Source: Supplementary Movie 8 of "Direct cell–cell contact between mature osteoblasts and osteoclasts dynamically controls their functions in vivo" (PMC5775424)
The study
The authors use intravital two-photon microscopy of skull bone in living, anaesthetised mice to film mature osteoblasts (bone-forming cells) and mature osteoclasts (bone-resorbing cells) together, and ask how the two are arranged, whether they interact, and how this relates to bone resorption, with and without parathyroid hormone (PTH).

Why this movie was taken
It is one of a set comparing untreated mice with mice given PTH for 1, 3 or 6 weeks; this is the 1-week case. The female Col2.3-ECFP/TRAP-tdTomato mouse received PTH under the skin (40 µg/kg/day for 5 days) and the probe pHocas-3 daily for 3 days. Cyan: mature osteoblasts. Red: mature osteoclasts. Green: pHocas-3, which fluoresces in acidic surroundings and reports local sites of bone resorption. Blue: bone (second harmonic signal). Single panel; each frame is a maximum projection of a stack with 3 µm steps, taken every 5 min. The printed clock runs from 0:00:00 to 4:00:00. Scale bar 50 µm.

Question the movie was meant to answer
After one week of PTH, where is the acid signal relative to the red and cyan cells, and does it change over 4 h?

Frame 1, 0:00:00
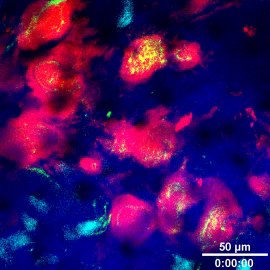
Bone remodelling here depends on two cell types sharing a skull surface: multinucleated osteoclasts (TRAP-tdTomato) that dissolve bone, and osteoblasts (Col2.3-ECFP) that rebuild it. A resorbing osteoclast is known to seal onto mineral and pump protons through V-ATPases in its ruffled border, dissolving mineral so that acid proteases such as cathepsin K can digest the collagen. pHocas-3 reports that acid, so it separates active osteoclasts from merely present ones. PTH acts mainly on osteoblast-lineage cells, and intermittent dosing favours formation while also promoting osteoclasts through RANKL. The movie asks where acid lies after a week of PTH, and whether it shifts over 4 h.

At the start, large osteoclasts, many 30–40 µm across, dominate this field, while fewer osteoblasts cluster mainly at one corner. Resorption is uneven: one osteoclast carries dense, speckled acid across most of its area, others have patches or thin arcs, and some have little, so neighbouring cells probably occupy different stages of resorption. Most osteoblasts lie apart from osteoclasts, but one sits beside an osteoclast with pHocas-3 strands between them. Those strands and a few isolated spots lie outside osteoclast bodies; they could be acid at a cell edge, residual probe or autofluorescent fibres. The projection collapses depth, so overlap alone does not prove contact.

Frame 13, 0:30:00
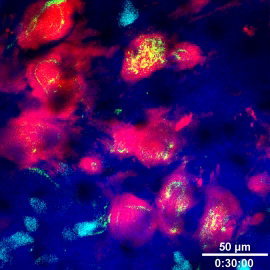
The osteoclasts keep resorbing from the same places, while acid inside them is redistributed over minutes. The most acid-rich osteoclast stays densely speckled, but its speckles rearrange between frames. The central osteoclast's scattered signal gathers into patches near its edge, and one lower osteoclast shows a clearer acid ring. Its neighbour draws in part of its upper margin, with acid still in its body. Proton pumping and vesicle traffic at the ruffled border could remodel acid this quickly, though a slight focal shift could sharpen some arcs.

The isolated pHocas-3 spot wanders back and forth over roughly 10 µm and changes shape. This corrects my earlier guess of fixed residual probe or a fibre: bone-bound probe would not roam, so the spot is probably inside a small motile cell, perhaps a phagocyte with acidic vesicles.

Osteoblasts hold their positions, and the strands between the osteoblast and its adjacent osteoclast persist, so they do not behave like acid cycling within osteoclasts.

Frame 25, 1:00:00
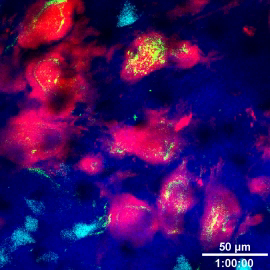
Most osteoclasts keep their resorption sites but reshape the acid within them, as expected if proton pumping and vesicle traffic continue at a fairly stable ruffled border. The central osteoclast loses some scattered signal along its lower margin and gathers an elongated streak at one side. The lower-right osteoclast concentrates pHocas-3 into a streak and extends fine projections from its upper margin. The small osteoclast beside the acid-rich one turns its arc into a compact patch and extends thin, forked processes away from that neighbour, so a cell can probably explore with its edge while still acidifying elsewhere.

The roaming pHocas-3 spot briefly overlaps the central osteoclast, then lies outside it five minutes later, about 15 µm away. That speed, roughly 3 µm/min, strengthens the case for a motile phagocyte; in this projection it may simply have passed above the osteoclast.

The osteoblast beside the acid strands starts to back away from its neighbouring osteoclast, its centre shifting nearly 3 µm since 0:30. The strands and the osteoclast's edge stay where they were, so the strands are probably not part of the osteoblast body.

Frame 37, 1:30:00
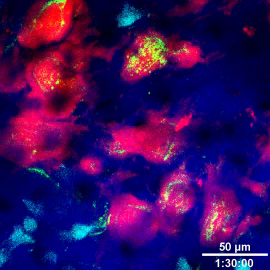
Acid remains inside the same osteoclasts after 90 minutes, so their resorption sites seem more stable than the acid pattern within them. The acid-rich osteoclast's speckles coalesce into coarser clumps, while the lower-right cell keeps its streaks. The osteoclast between it and the one beside the osteoblast strands loses its small lower patch but keeps a bright upper arc, as if pumping there stopped or that lobe left the imaged depth. One left-hand osteoclast's arc breaks into scattered speckles late in the interval, probably through ruffled-border or vesicle rearrangement. At the right edge, a small osteoclast stretches out a process with little pHocas-3 signal, so edge movement does not require detectable acid.

The roaming spot lingers, jumps about 10 µm between 1:10 and 1:15, pauses, then is gone by 1:30. This stop-and-go movement fits a motile phagocyte that left the imaged depth, though its acid could also have faded.

The osteoblast beside the strands continues its slow retreat, by about another 2 µm, while the strands stay against the osteoclast's edge.

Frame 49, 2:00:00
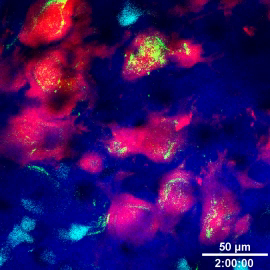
Acid still lies mainly within the same osteoclasts at two hours, so resorption seems anchored while its local machinery keeps remodelling. The small osteoclast beside the acid-rich one strengthens its pHocas-3 patch from about 1:45, consistent with renewed proton pumping or acidic vesicles gathering there. The lower-right osteoclast goes the other way: its long streaks break into scattered specks and a compact lower focus. In the left-hand osteoclast, the bright spots along the lower margin dim while fine speckles persist, so acid does not rise or fall in step across the field.

Cells also move. The small osteoclast beside the lower-right one draws in its outer arm by about 8 µm and becomes more compact. The right-edge cell flattens into a thin, curved sheet and shifts about 9 µm toward the lower-right osteoclast, so it is migrating as well as changing shape. Both carry little acid, which fits other work in which non-resorbing osteoclasts are looser and move along the bone while resorbing ones stay attached (PMC6443987).

The osteoblast beside the strands has now backed about 8 µm from its starting position, and the acid strands persist in place. The roaming spot flickers faintly at 1:40 and 1:50 but does not return to its earlier brightness.

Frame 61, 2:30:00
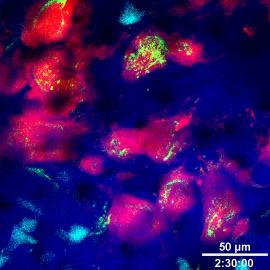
The osteoclasts keep their acid-bearing territories at 2:30 while continuing to rearrange the acid inside them, probably through ruffled-border remodelling and vesicle traffic. In the acid-rich osteoclast, speckles merge into a dense cap and curved band, leaving separate granules toward its lower edge. The lower-right osteoclast regathers its scattered acid into curved streaks around its lower body. The lower-left osteoclast loses a streak at its lower margin and gains a fine line along its upper side.

Edge remodelling again occurs where pHocas-3 is sparse. The lower-right osteoclast sends a fan of fine projections from its upper margin, and the thin right-hand cell migrates about 7 µm toward that margin, trailing a slender process. They may touch, but the projection cannot show contact.

The roaming spot is back at 2:15 and 2:25, small and compact, and missing in between, so whatever carries it moves in and out of the imaged depth or loses and regains its acid.

The osteoblast beside the strands drifts another 1–2 µm away, leaving the strands more exposed against the osteoclast. The strand below the lower-left osteoclast thickens but keeps the length, roughly 27 µm, that it had at the start. Such stable outlines fit a fixed fibre, a matrix edge or a thin cell margin better than moving vesicles.

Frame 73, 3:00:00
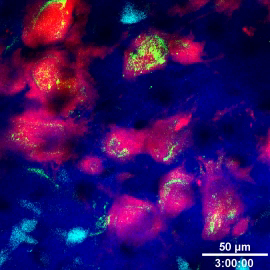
The osteoclasts continue resorbing from the same sites at three hours, but acid organisation again changes independently from cell to cell. In the lower-left osteoclast, the line along the upper side sharpens from about 2:40 and specks on the left side clump by 3:00, with a fainter line below. This outlines a partial ring that could follow the edge of a ruffled border. Meanwhile, the small osteoclast beside the acid-rich cell loses most of its bright pHocas-3 patch with little shrinkage, so acid there probably falls or vesicles disperse. The TRAP-positive bridge between these two cells also thins, as if they were separating. The central osteoclast is narrowing too, its waist now about 15–18 µm against 24–28 µm at the start.

Protrusions keep remodelling: the lower-right osteoclast's upper fan becomes distinct fingers, while the thin cell beside it shortens its trailing process and edges toward those fingers, its leading end gaining specks of acid. Rear withdrawal with front advance looks like migration toward the osteoclast, not loss of contact.

The roaming spot shows at 2:35 and 2:45–2:50, within about 10 µm of where it was last seen, then almost disappears.

The osteoblast drifts another 1–2 µm from its osteoclast; the strands flicker in brightness but persist.

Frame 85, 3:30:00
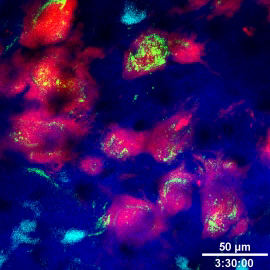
The osteoclasts keep their resorption territories at 3:30 while acid gathers in some and disperses in others. In the large left-hand osteoclast with the dark hollow, a bright pHocas-3 focus builds on the far rim from about 3:15 and persists, while the main patch turns coarser and clumpier. Resorption there probably strengthens locally, through proton pumping or acidic vesicles gathering. The central osteoclast's long streak instead breaks into specks as its waist goes on narrowing.

The lower-right osteoclast's fingers fold into a more tangled margin, and the thin cell beside it now overlaps that edge, having drawn in its trailing process. Its leading end brightens with pHocas-3 from about 3:10, so a migrating cell that carried little acid seems to start acidifying where it reaches the osteoclast. The small osteoclast beside the acid-rich one redirects its slender process, and the gap between those two cells widens.

A roaming acid spot reappears above the central osteoclast, brightest at 3:15, and lies about 10 µm away by 3:30, consistent with a motile cell passing through the imaged depth. A smaller nearby spot stays put, so isolated acid spots probably have more than one source.

The osteoblast beside the strands elongates and backs away a further 2 µm, while the strands stay.

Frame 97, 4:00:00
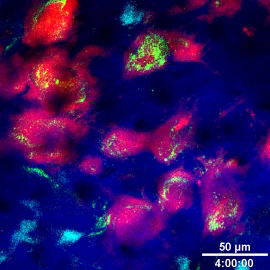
The osteoclasts finish the four hours still acidifying the same territories, so resorption looks anchored while its fine organisation keeps turning over. In the large left-hand osteoclast, the acid focus on the far rim persists and extends into a short streak, which supports sustained local acidification there. The lower-right osteoclast gathers pHocas-3 into a denser lower focus, while the small TRAP-positive body at its base dims and shrinks, by retraction or by leaving the imaged depth. The central osteoclast's waist thins further, leaving two acid-bearing lobes joined by a bridge of roughly 8–13 µm.

The roaming spot brightens at 3:35, vanishes at 3:40, shows faintly about 10 µm away at 3:45, and is near its earlier site again at 3:50. Disappearance therefore need not mean departure; its acid or depth may fluctuate. The small spot beside it stays put.

The osteoblast near the strands retreats another 3 µm, about 15 µm in all, and tapers to a tail that ends near the tip of one strand. Across the movie, acid stays mostly in osteoclasts, largely away from osteoblasts; the strands remain an exception of uncertain origin. Without an untreated comparison, this movie cannot assign that arrangement to PTH.

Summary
Osteoclasts and osteoblasts share this bone after a week of PTH, and pHocas-3 reports where osteoclasts acidify it. From 0:00 to 4:00 acid persists in the same large osteoclasts, while its pattern inside them changes within minutes, probably through proton pumping, ruffled-border remodelling and vesicle traffic. The acid-rich osteoclast's fine speckles coarsen from 1:30 into a band around a clearer patch by 4:00. The lower-left osteoclast forms a partial acid ring by 3:00, and the left-hand one adds a focus on its far rim from 3:15. The upper-left osteoclast's acid line along one side breaks up into diffuse specks by 4:00.

Cells move too. The lower-right osteoclast extends and reshapes an upper fan from 0:30–1:00. A small, acid-poor osteoclast migrates toward that fan from 1:30, overlaps it by 3:30, and gains acid at its leading end from about 3:10. The osteoblast beside the acid strands backs steadily away from its neighbouring osteoclast from about 0:30, by about 15 µm in all, while the strands and the osteoclast's edge stay.

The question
About 95% of the acid signal lies over osteoclasts from 0:00 to 4:00, as patches, streaks and arcs covering part of each cell. Osteoblast bodies carry little, and most lie apart from acid-bearing osteoclasts. The exceptions are strands between one osteoblast and an osteoclast, strands beside the lower-left and upper-left osteoclasts, and small isolated spots. Over 4 h acid changes mainly in arrangement: compare 0:00, 2:00 and 4:00. The left-hand, lower-left and central osteoclasts gain acid, while the lower-right cell and its neighbour lose some. Summed over the field, acid signal is about 10–15% higher in the last hour than in the first, a small rise that focus could explain, although TRAP-tdTomato fades by roughly a fifth. The movie answers clearly for location, but only partly for change, because depth is collapsed.

In the untreated movie of the same set, acid also lies over osteoclasts but covers a smaller share of them, about 2–5% against 8–10% here. That is one field each with unknown display settings, so it does not establish an effect of PTH.

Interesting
The central osteoclast narrows at its waist throughout, from 24–28 µm at 0:00 to about 8–13 µm at 4:00, leaving two lobes, both with acid. It could be dividing: osteoclast fission has been filmed in culture, after compartments became joined by thin bridges (PMC3349023), and in living mice (PMC7938889). But the lobes differ in TRAP-tdTomato brightness with a visible seam by 2:30, so two abutting or overlapping cells could instead be separating. The narrowing is clear, fission uncertain. Longer filming with nuclear and membrane labels, or photoconversion of one lobe, would decide.

The acid-rich osteoclast and its small neighbour do the reverse of fusing. A TRAP-positive bridge joins their upper edges from the start to about 2:20, then thins, and by 4:00 a gap of about 5–7 µm separates them in projection. The neighbour's acid patch fades by 3:00, as the bridge thins, which could mean that a shared or touching zone is lost. Fading of the acid-rich cell's reporter, by about half, may exaggerate the gap; z-stacks and cytoplasmic dye exchange would test whether they were ever connected.

The osteoblast's retreat leaves acid strands in place, so they are probably not part of its body. They could be the osteoclast's edge or processes, unlabelled cells, or matrix-associated signal; confidence is low. Whether the retreat is a loss of contact is also open, since the projection cannot show that the two cells touched. Imaging without probe, a membrane label and local proton-pump inhibition would separate the strand explanations, and tracking many osteoblasts would show whether retreat is common.

